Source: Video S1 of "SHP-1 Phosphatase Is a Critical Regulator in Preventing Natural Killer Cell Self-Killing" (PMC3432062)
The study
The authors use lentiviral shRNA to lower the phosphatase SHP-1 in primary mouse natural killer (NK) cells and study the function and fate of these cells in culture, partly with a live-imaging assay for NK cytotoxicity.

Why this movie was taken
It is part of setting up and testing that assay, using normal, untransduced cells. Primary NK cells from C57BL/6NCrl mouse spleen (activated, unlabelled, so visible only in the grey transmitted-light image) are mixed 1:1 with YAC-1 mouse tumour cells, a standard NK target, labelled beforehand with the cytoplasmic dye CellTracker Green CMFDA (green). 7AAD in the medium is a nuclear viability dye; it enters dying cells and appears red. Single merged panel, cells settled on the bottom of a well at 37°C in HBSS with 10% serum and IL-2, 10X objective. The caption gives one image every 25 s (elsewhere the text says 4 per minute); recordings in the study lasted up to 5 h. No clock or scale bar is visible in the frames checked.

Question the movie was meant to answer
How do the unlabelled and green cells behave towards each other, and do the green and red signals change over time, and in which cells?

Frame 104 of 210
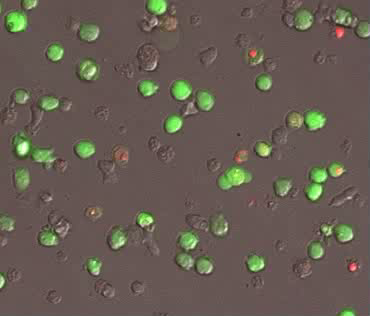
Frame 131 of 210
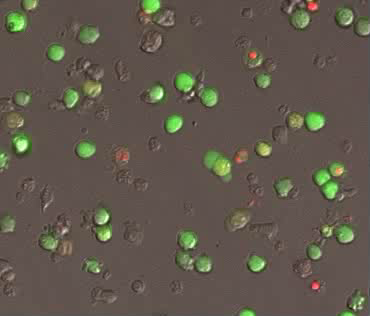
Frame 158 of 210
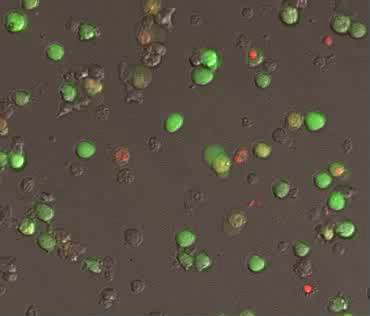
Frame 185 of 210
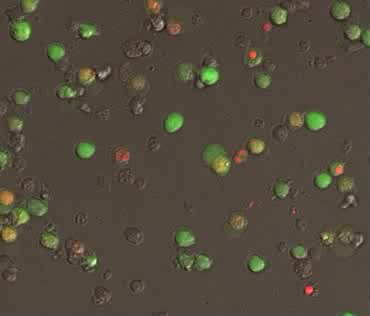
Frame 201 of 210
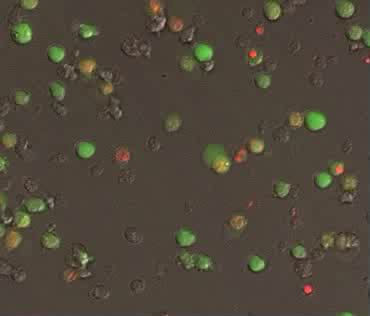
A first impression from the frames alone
A CMFDA-filled balloon outlasts the failing cell body by most of the movie. The frames show one large smooth bulge staying CMFDA-filled and hardly changing to the last frame, while the adjoining body becomes granular and progressively 7AAD-tinted with a bright internal point. Small cytosolic dye should equilibrate quickly through an open neck. Inference: the bleb neck has probably closed, leaving a sealed cytoplasmic vesicle on a leaky body, which might be a way to shed or isolate damaged membrane. A slow leak that spares CMFDA everywhere, with 7AAD visible only where DNA lies, would look similar and is a serious alternative.

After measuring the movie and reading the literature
Dying cell's green balloon: sealed or open, unresolved
A tumour cell attacked by killer cells grows a green balloon that enlarges and keeps its dye about as well as live neighbours do, while the reddening cell body loses more, but their brightness falls together, so the movie cannot say whether the balloon has sealed itself off.

Against my first reading, stated first: total green in the balloon falls only to 0.78-0.82 over frames 114-210, the same as two live neighbours (0.78, 0.79), while the body side falls to 0.49-0.53. The tests that would settle the neck (bleaching recovery, a membrane dye in 3D, raw channels) cannot be run.

One YAC-1 target, with an NK cell attached around frames 40-64, buds smooth green lobes, the first beside that NK cell. From about frame 112 a large and a small lobe flank the body. The large one grows from 196 to 278 px while the small one disappears. The body turns granular and red; the balloon never reddens. So the persistent balloon is real, but it is not unchanging.

Does it outlast the body? Mean brightness says no: 0.54 remains in the balloon and 0.60 in the body, a parallel fall that survives shifting the circles, although spill-over above about 10% would reverse the order. Total green says yes. The difference lies in the balloon's growth. A sealed balloon that swells and dilutes predicts this; so does an open neck through which fluid and dye move into the growing balloon at shared concentration. I prefer the open neck (about 65%) because it explains the parallel brightness without coincidence, because the cluster outline stays constant, and because 2 of 2 other measured ballooned cells have faint balloons on dim bodies. A closed neck keeps about 25%. The whole cluster falls to 0.61 against 0.78-0.79 in live cells, so some dye is probably lost beyond bleaching. Real rupture looks different: 1 neighbour lost about 70% of its green within one frame interval.

The paper's Figure S2C shows this same cell late, with separate channels: both parts green, the body brighter, and 7AAD in the body only. It does not discuss the balloon in the passages read. Figures 5 and 6 show other cells and no comparable balloon. Sampled frames of the target-only movie S3 show no case.

Red confined to the body says little about a seal, since 7AAD shows where DNA is (established knowledge). Large blebs on NK targets are known (PMC8323222), as are ballooning in secondary necrosis (PMC5216131), balloons that persist without rupture (PMC9754625) and pore elimination within blebs (PMC3931818). What remains new is one cell's dye time course. Seen: the growth and the two fading patterns, in 1 of 1 cell. Untested: the neck, the death pathway, and any role in isolating damaged membrane.

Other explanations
1. Sealed balloon, swelling and diluting on a leaky body. For: its total green falls only at the live-cell rate while the body side loses more. Against: it must dilute by just enough to match the body's brightness fall; 2 of 2 other measured ballooned cells did not retain bright balloons. About 25% for a closed neck. Isolation of damaged membrane as its purpose has no test here, under 5%.
2. Slow leak sparing CMFDA, red visible only at DNA. The second half is very likely in any case. The first half is only partly right, since the whole cluster falls to 0.61 against 0.78-0.79 in live cells, so some loss beyond bleaching is likely.
3. Optical effects: tilt, focus, overlap or absorption by 7AAD lower the body's apparent total without dye loss. Not excluded, about 10%, overlapping with the above.
4. A second cell or ghost lying over the first. Against: lobes bud from this cell and move with it, and no 7AAD appears in the balloon. About 3%.
5. Pure display artefact. The frame-202 background jump does not alter the background-subtracted values, and the separate green panel shows the balloon. Under 2%.

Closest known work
Nearest: PMC8323222 (opened). Primary human NK cells make some epithelial targets form one large bleb at the synapse, then rupture with abrupt loss of a cytosolic reporter. Same: large bleb on an NK target; here the first bud lies beside the NK cell. Differs: species, targets, and here no abrupt loss.
PMC5216131 (opened): apoptotic blebbing turns to ballooning and secondary necrosis through DFNA5. Same shape, no NK cells.
PMC9754625 (opened): ballooned shape is sustained on non-viable cells when NINJ1-driven rupture is blocked. Persistence of balloons is known.
PMC3931818 (opened): toxin pores eliminated in thin-necked blebs, and microvesicle shedding, using annexin reporters absent here. This is the damage-isolation idea already in print.
PMC12401683 (opened): apoptotic bodies keep membrane integrity at first; detached bodies, not an attached balloon.
Left as new: one unreplicated body-versus-balloon dye time course in an NK-attacked YAC-1 cell.

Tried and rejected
My first report called the sealed reading unsupported from mean brightness alone. The area and total-green checks went against that, so I withdraw "the balloon holds dye no better" and "refuted".
Also rejected: the first live-control positions, which missed the cells (zeros; corrected); luma as a measure of body dye (balloon/body luma ratio 0.57 to 0.36), because body luma includes rising red and transmitted-light texture; cell90 at frames 206-208, where the circle missed the cell; the red object at (240,157) as a spill-over standard, since it touches green cells.

